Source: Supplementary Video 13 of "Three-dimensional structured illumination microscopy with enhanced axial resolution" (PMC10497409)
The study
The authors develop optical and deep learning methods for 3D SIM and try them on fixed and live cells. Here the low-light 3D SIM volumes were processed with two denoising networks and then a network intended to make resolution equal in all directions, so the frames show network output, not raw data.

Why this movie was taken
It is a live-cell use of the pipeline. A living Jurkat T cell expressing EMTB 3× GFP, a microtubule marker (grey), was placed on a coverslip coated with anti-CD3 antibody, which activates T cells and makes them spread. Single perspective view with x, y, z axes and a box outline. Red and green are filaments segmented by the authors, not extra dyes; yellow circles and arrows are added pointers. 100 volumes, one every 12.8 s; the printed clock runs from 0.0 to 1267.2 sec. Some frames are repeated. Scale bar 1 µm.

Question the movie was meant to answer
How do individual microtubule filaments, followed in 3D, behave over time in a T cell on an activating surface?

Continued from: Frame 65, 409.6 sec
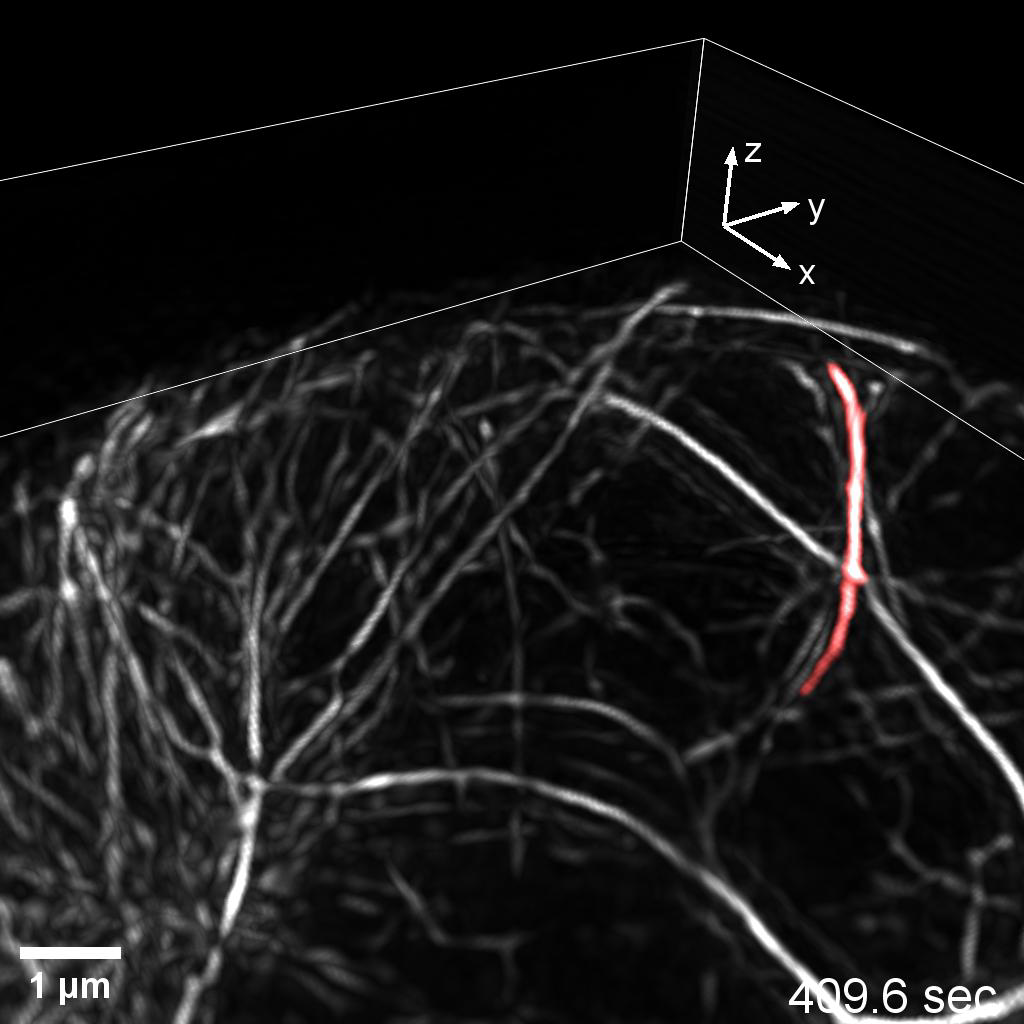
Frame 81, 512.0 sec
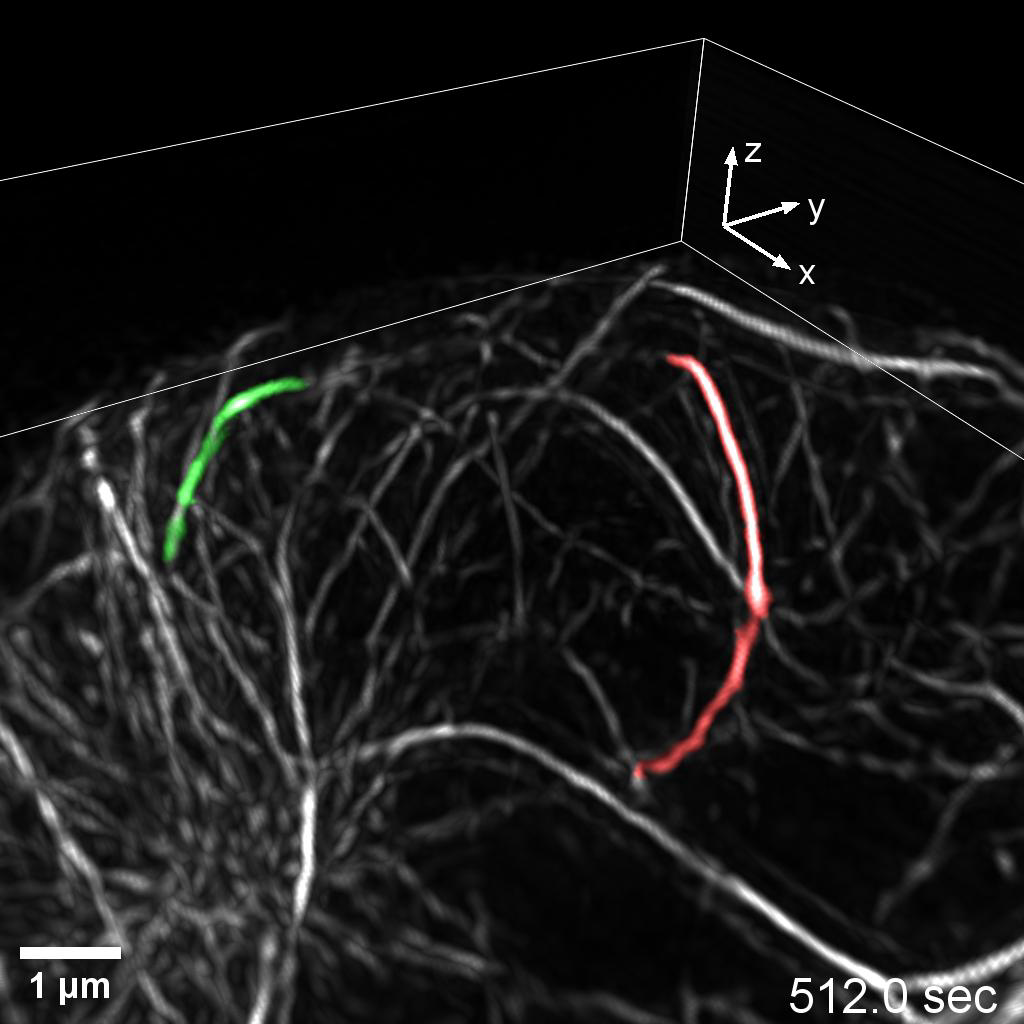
The two sides of the network draw toward each other. The left-flank branch point shifts about 0.6 µm inward, mostly after 473 s, while the segmented filament's mid-length crossing shifts about 1 µm inward from the opposite side. In a companion view of this same cell the organizing centre also moves roughly 1.5 µm toward the cell's middle, and the authors describe its movement and the filament's as correlated and inward. Opposing movements argue for internal forces, probably motors or cortical flow, rather than drift alone. The main arch slides about 0.5 µm, and in side view its inner part now humps away from the coverslip, as a filament buckling under inward compression would.

The thick bundle at the crossing runs straight through until 435.2 s. It then dims and kinks, and by 486.4 s its far half no longer clearly continues. Severing, depolymerization or unbundling could do this, as could movement in depth. The upper bundle also sags, and the smaller bundle above the arch shortens to a straight piece.

The segmented filament bows and lengthens from about 3.3 to 4.9 µm. A dim strand already lay beyond its tip, so tracing may supply much of this.

A second, curved filament is marked for the first time on the left flank; that does not show new nucleation. Below it, fine filaments now radiate from a dense focus, which matches where the authors place the organizing centre.

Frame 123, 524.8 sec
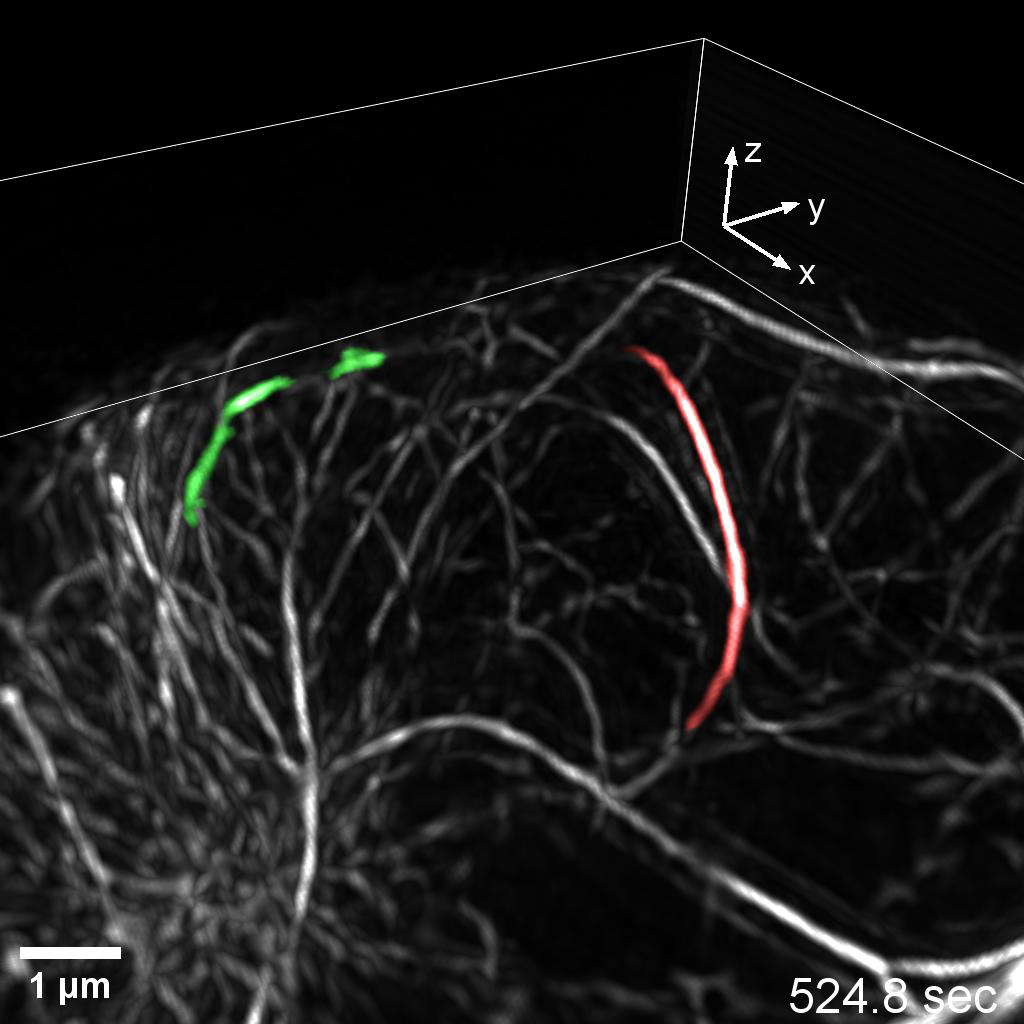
Over this single 12.8 s step, the upper network shifts and reconnects while the front-right fork barely moves, so local forces are more likely than whole-cell drift. The first segmented filament slides about 0.2 µm sideways toward the left flank and its bent upper end straightens, shifting about 0.4 µm. That end lies at the upper face of the imaged slab in the authors' side view, so it is probably where the filament leaves view and cannot report growth. Its lower trace shortens by about 0.6 µm, but an unmarked strand still runs from there to the main arch, so this is probably a tracing change rather than depolymerization.

The second filament's trace now reaches about 0.8 µm farther along the upper margin. That would be roughly 4 µm/min, slow for a Jurkat plus end unless it paused, and a gap splits the trace, so a dim stretch or a neighbouring filament could explain it as well.

In the sparse central region, two pieces now read as one bent strand landing on the main arch. Sideways movement or growth could join them, as could alignment in depth.

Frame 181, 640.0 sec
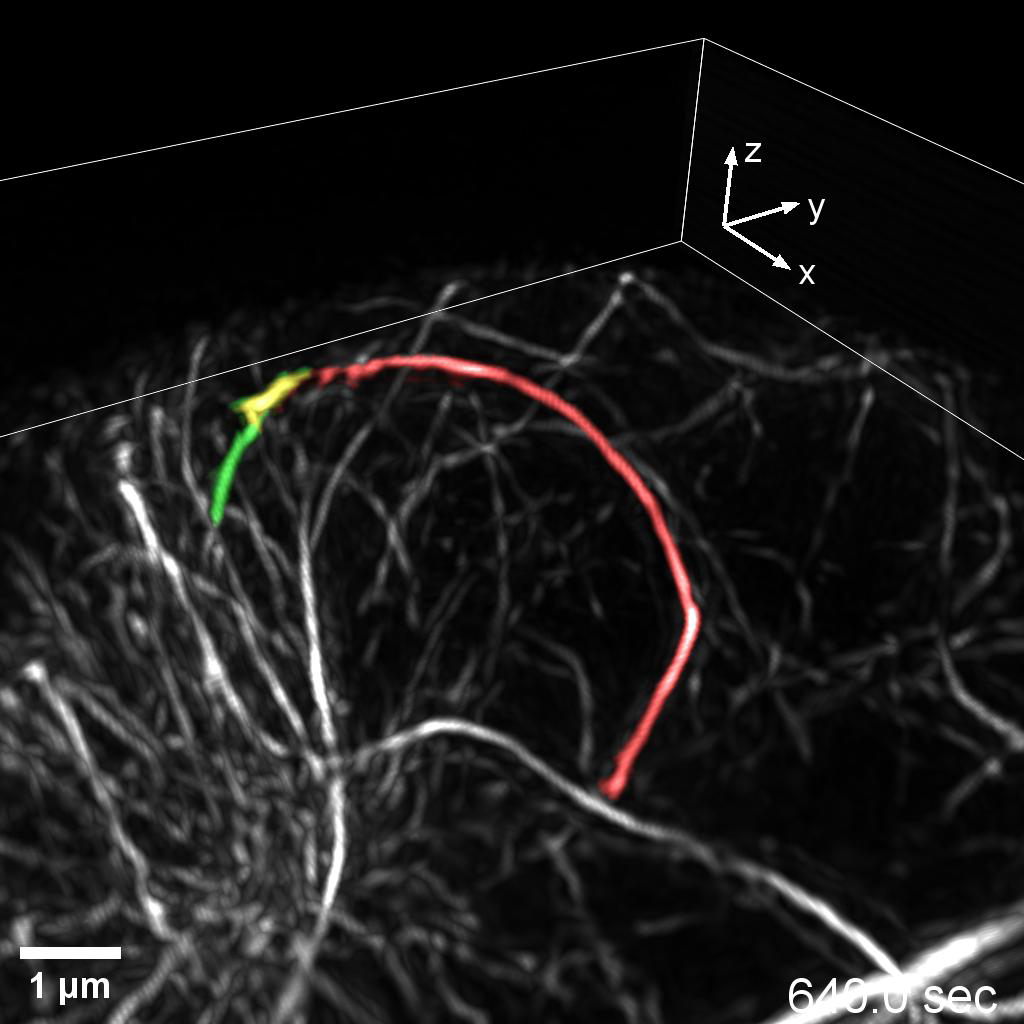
The centrosome nears the coverslip while the first segmented filament becomes a long arch spanning the sparse central region. In the authors' companion view of the same cell the organizing centre drops to within about half a micrometre of the lowest filaments by 614.4 s.

The first filament's upper end appears to advance about 4 µm toward the left flank and meets the second by 614.4 s, but not smoothly. A faint, detached stretch is traced ahead of it at 576.0 s and shortens by about 1 µm at 588.8 s; the continuous trace then gains nearly 3 µm between 601.6 and 614.4 s. That step implies 12 to 14 µm/min, near the 18 µm/min modelled for Jurkat plus ends [PMC7817182], so growth is possible. However, side view shows the whole new stretch lying flat along the upper face of the imaged slab, where a filament sinking into view, or dim filaments becoming traceable, would look the same. The two traces overlap for about 1.6 µm at 627.2 s and half that by 640 s, when the adjoining stretch looks beaded, so contact may be loosening; overlap in depth could mimic contact.

The lower trace now reaches the main arch along the strand unmarked at 524.8 s, supporting my view that its earlier shortening was a tracing change. The filament also moves sideways past the inner strand, which ends up on its outer side, suggesting free sliding rather than firm crosslinking there. Meanwhile the upper-right bundle dims and a thick bundle sweeps across the front-right fork.

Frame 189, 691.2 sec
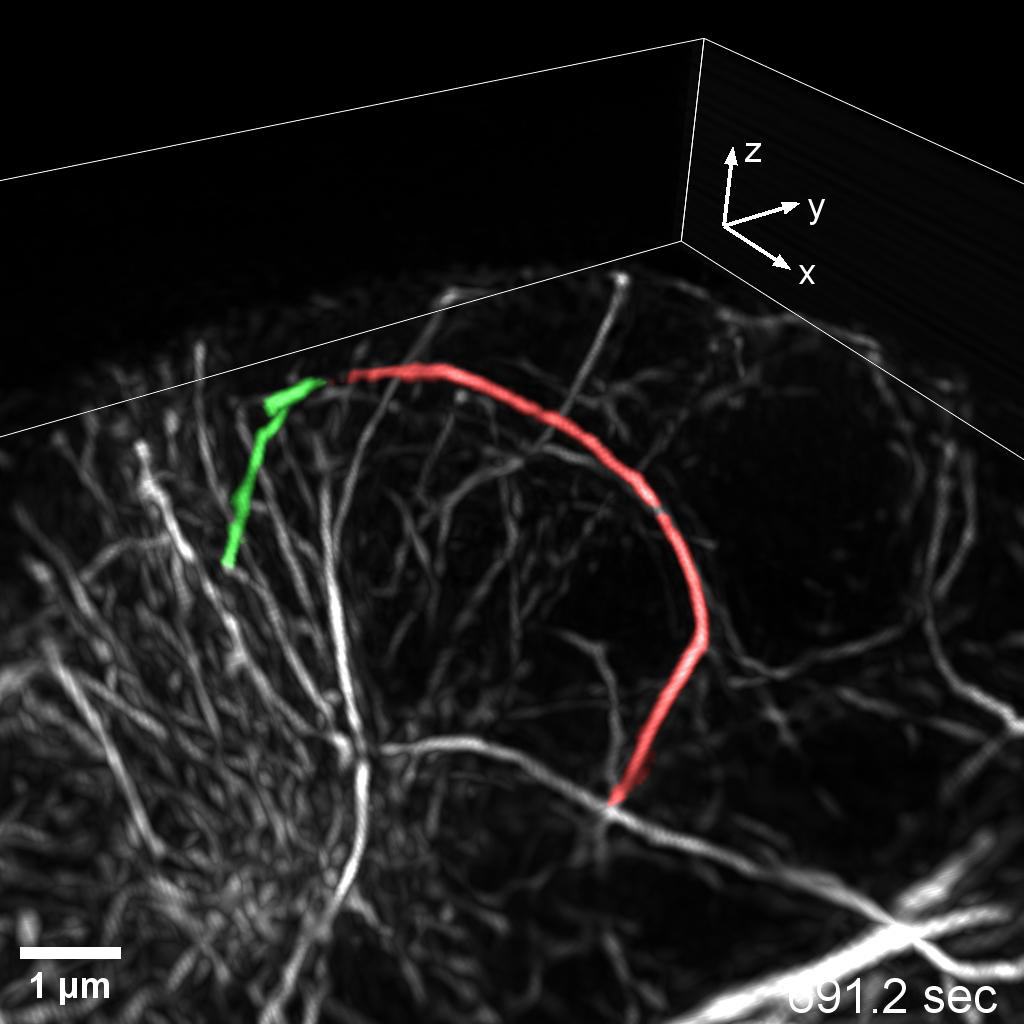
The first segmented filament's trace loses its contact with the second along the upper margin. They still overlap by about 0.8 µm at 678.4 s, but by 691.2 s the first filament's trace has withdrawn about 1 µm, leaving only a faint link. That is 4 to 5 µm/min, far below the shrinkage speed modelled for Jurkat cells, though a brief shrinkage between volumes could give it. The second filament's trace keeps the same path, however, and this stretch still runs along the upper face of the imaged slab, so reassignment of a shared strand or slipping out of view explains it equally well. The second filament's lower end gains about 0.7 µm by 652.8 s, then loses part of it; a dim strand already lay beyond.

Below, the first filament stays at the main arch, where the inner strand now joins it. Upper-right strands clear, leaving a rounded sparse area that an organelle might occupy.

At the front right, the thick bundle splays and the arch strand passes beyond it, probably through unbundling or sideways movement, so this is a crossing of bundles rather than a shared anchor.

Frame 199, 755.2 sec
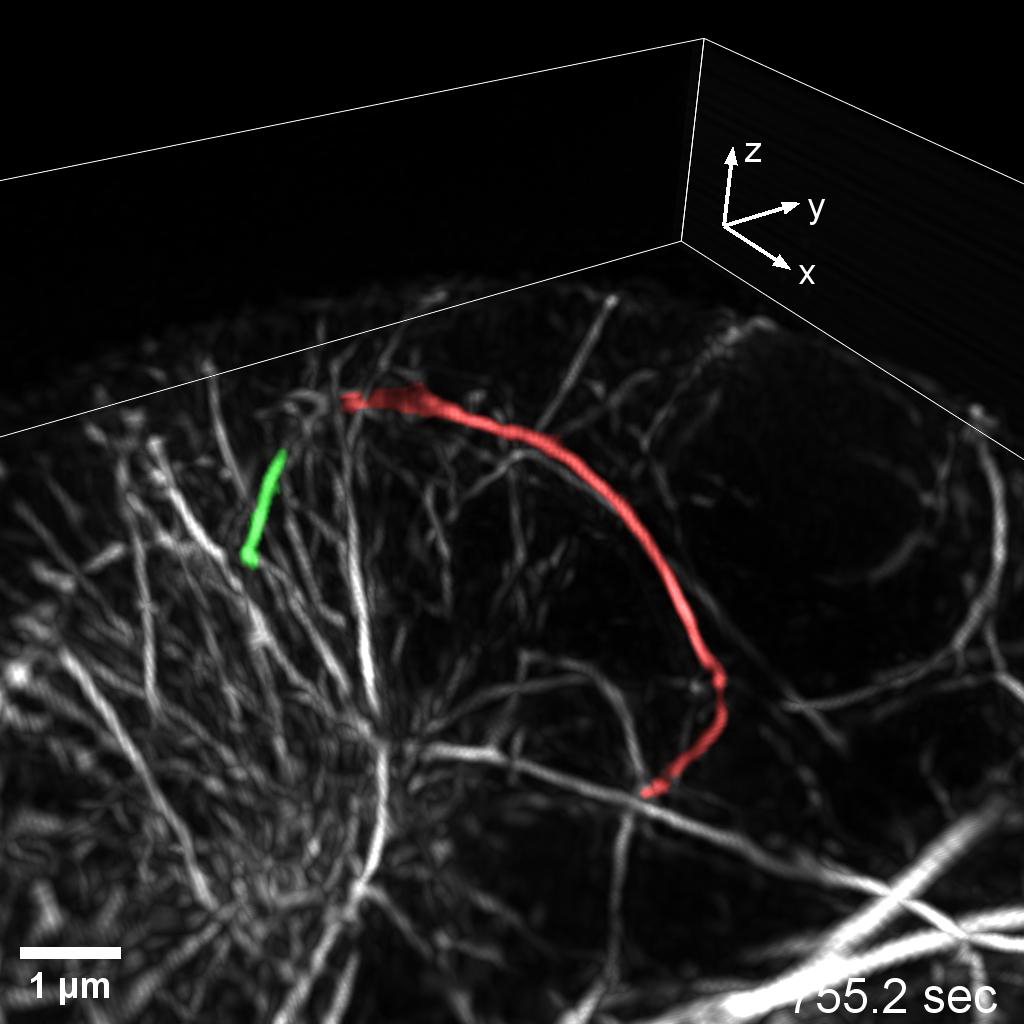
The main arch loses its bow and flattens against the coverslip while the first segmented filament is bent beside it. At 691.2 s the arch still humps between the left-flank branch point and the filament's foot; by about 742 s it runs nearly straight, and the authors' side view shows it lying at coverslip level. Over the same period the first filament's lower kink rounds into a hook while its foot stays close to the arch. In side view that bend sinks about 0.7 µm to the coverslip, and the authors mark it as a buckling site, so downward compression onto the contact is the best reading. Nearby, the inner strand now reads as a loop reaching toward the left-flank bundle, and a strand emerges below its contact with the arch, perhaps one filament crossing it. Growth, or movement that brings dim filaments into line, could explain both.

The two segmented filaments separate along the upper margin, but less simply than I described. Their overlap returns at 704 s over about 1.6 µm, so the apparent loss at 691.2 sec was probably reassignment of a shared strand. The overlap then halves and is gone by 729.6 s, when the first trace has taken over the bend. Its end next withdraws about 0.9 µm in 26 s, while the second shortens to a straight 1.1 µm piece. Depolymerization is possible, but faint curled strands remain in the gap, so dimming or unbundling could also break the traces.

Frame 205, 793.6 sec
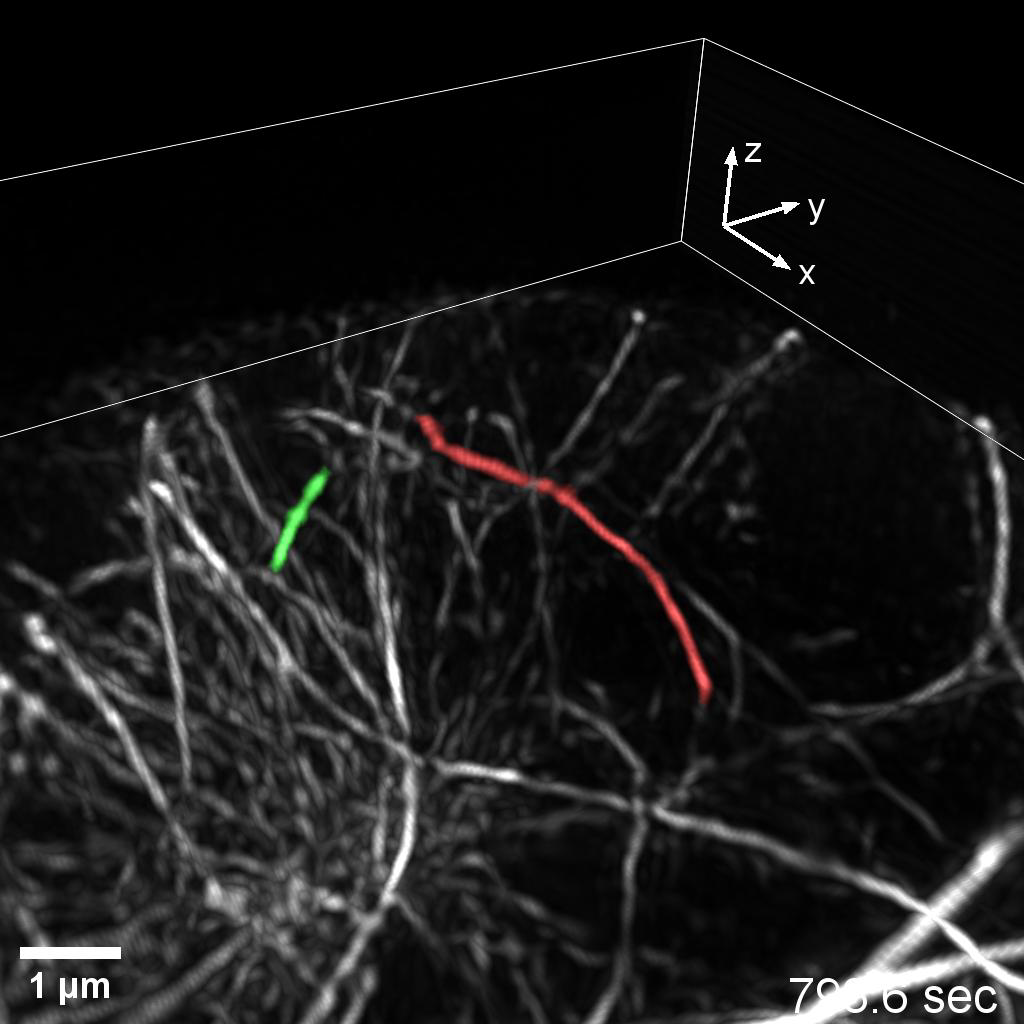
The first segmented filament loses its apparent attachment to the main arch. Its hooked lower trace shortens in two steps and is gone by 780.8 s, roughly 1.6 µm in 26 s, or nearly 4 µm/min. However, unmarked strands still link the tip to the arch then, dimming only by 793.6 s, when a bent strand lies just outside the tip. This weakens my buckling reading: the hook may belong to a neighbour splaying from a shared bundle, though depolymerization remains possible.

At the upper margin the two traces touch again at 768.0 s, then part as the first withdraws about 1.1 µm. A strand persists along the vacated path, again favouring reassignment over shrinkage.

The upper arc sags about 0.5 µm, and the inner loop loses its arm toward the left flank. Its crossing with the arch holds while the left-flank branch point shifts about 0.3 µm, implying uneven internal pulling. Right of the hook, a thin strand lengthens by about 1.3 µm, possibly by plus-end growth, though dim pieces already lay ahead.

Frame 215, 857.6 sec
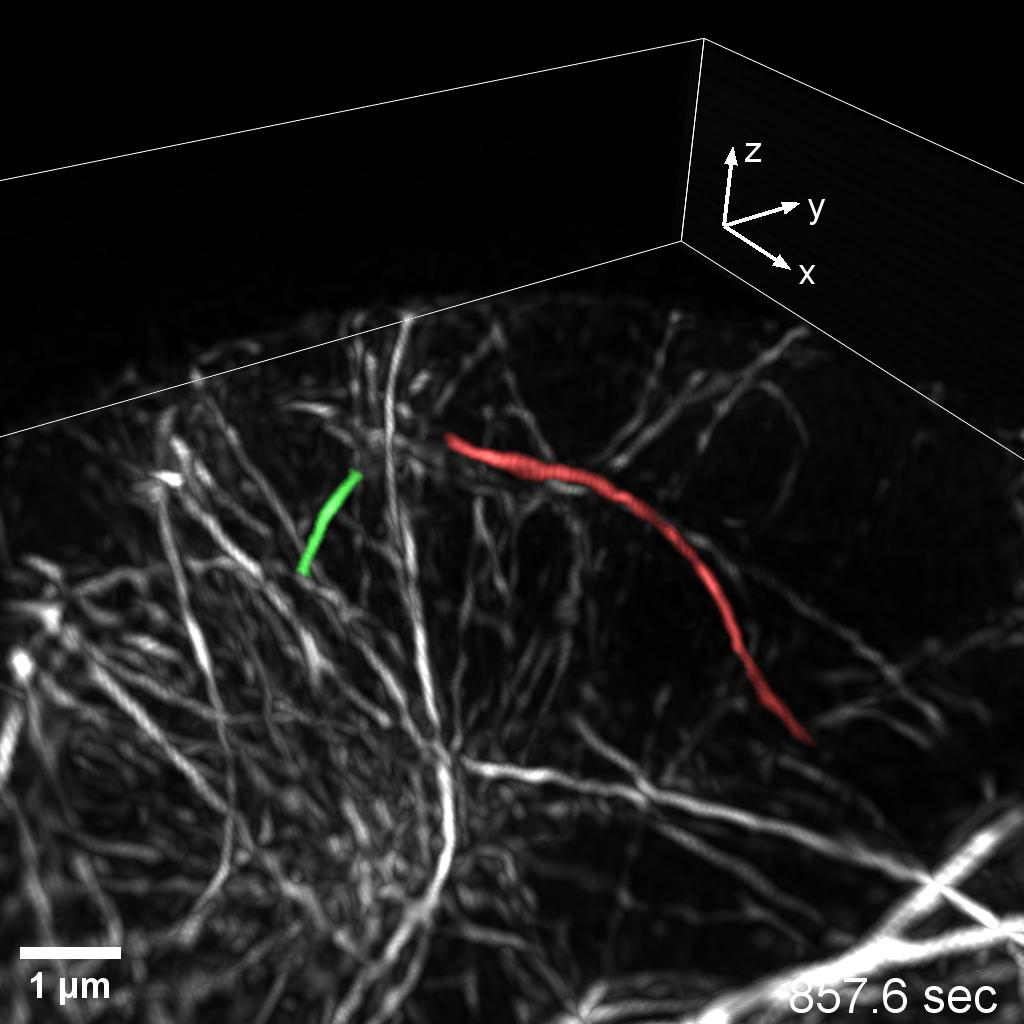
The array is shifted unevenly while its crossings rearrange. The left-flank branch point and second segmented filament move about 0.3 to 0.4 µm toward the sparse centre, mostly after 832 s, but the front-right fork moves only about half as far, so drift alone cannot explain it. In the authors' companion view the organizing centre moves about 0.5 µm toward the cell's middle in this interval, close to the coverslip, so these left-flank strands are probably carried along with the centrosome. The first filament bows outward farther, about 0.6 µm, probably under motor or cortical forces. Its lower trace gains, loses and regains roughly 1 µm in successive 12.8 s steps after 819.2 s. Each change implies about 5 µm/min, possible for a dynamic end that also pauses, but the tip's path differs each time, favouring switching between neighbouring filaments.

On the main arch, the limb below the inner strand's crossing fades and an oblique strand replaces it, so that contact may pivot or exchange filaments. A left-flank strand becomes continuous for about 1.5 µm beyond its former end, by growth or alignment with a dim strand already below. The right-flank bundle swings out of view, so its loss is not evidence of depolymerization.

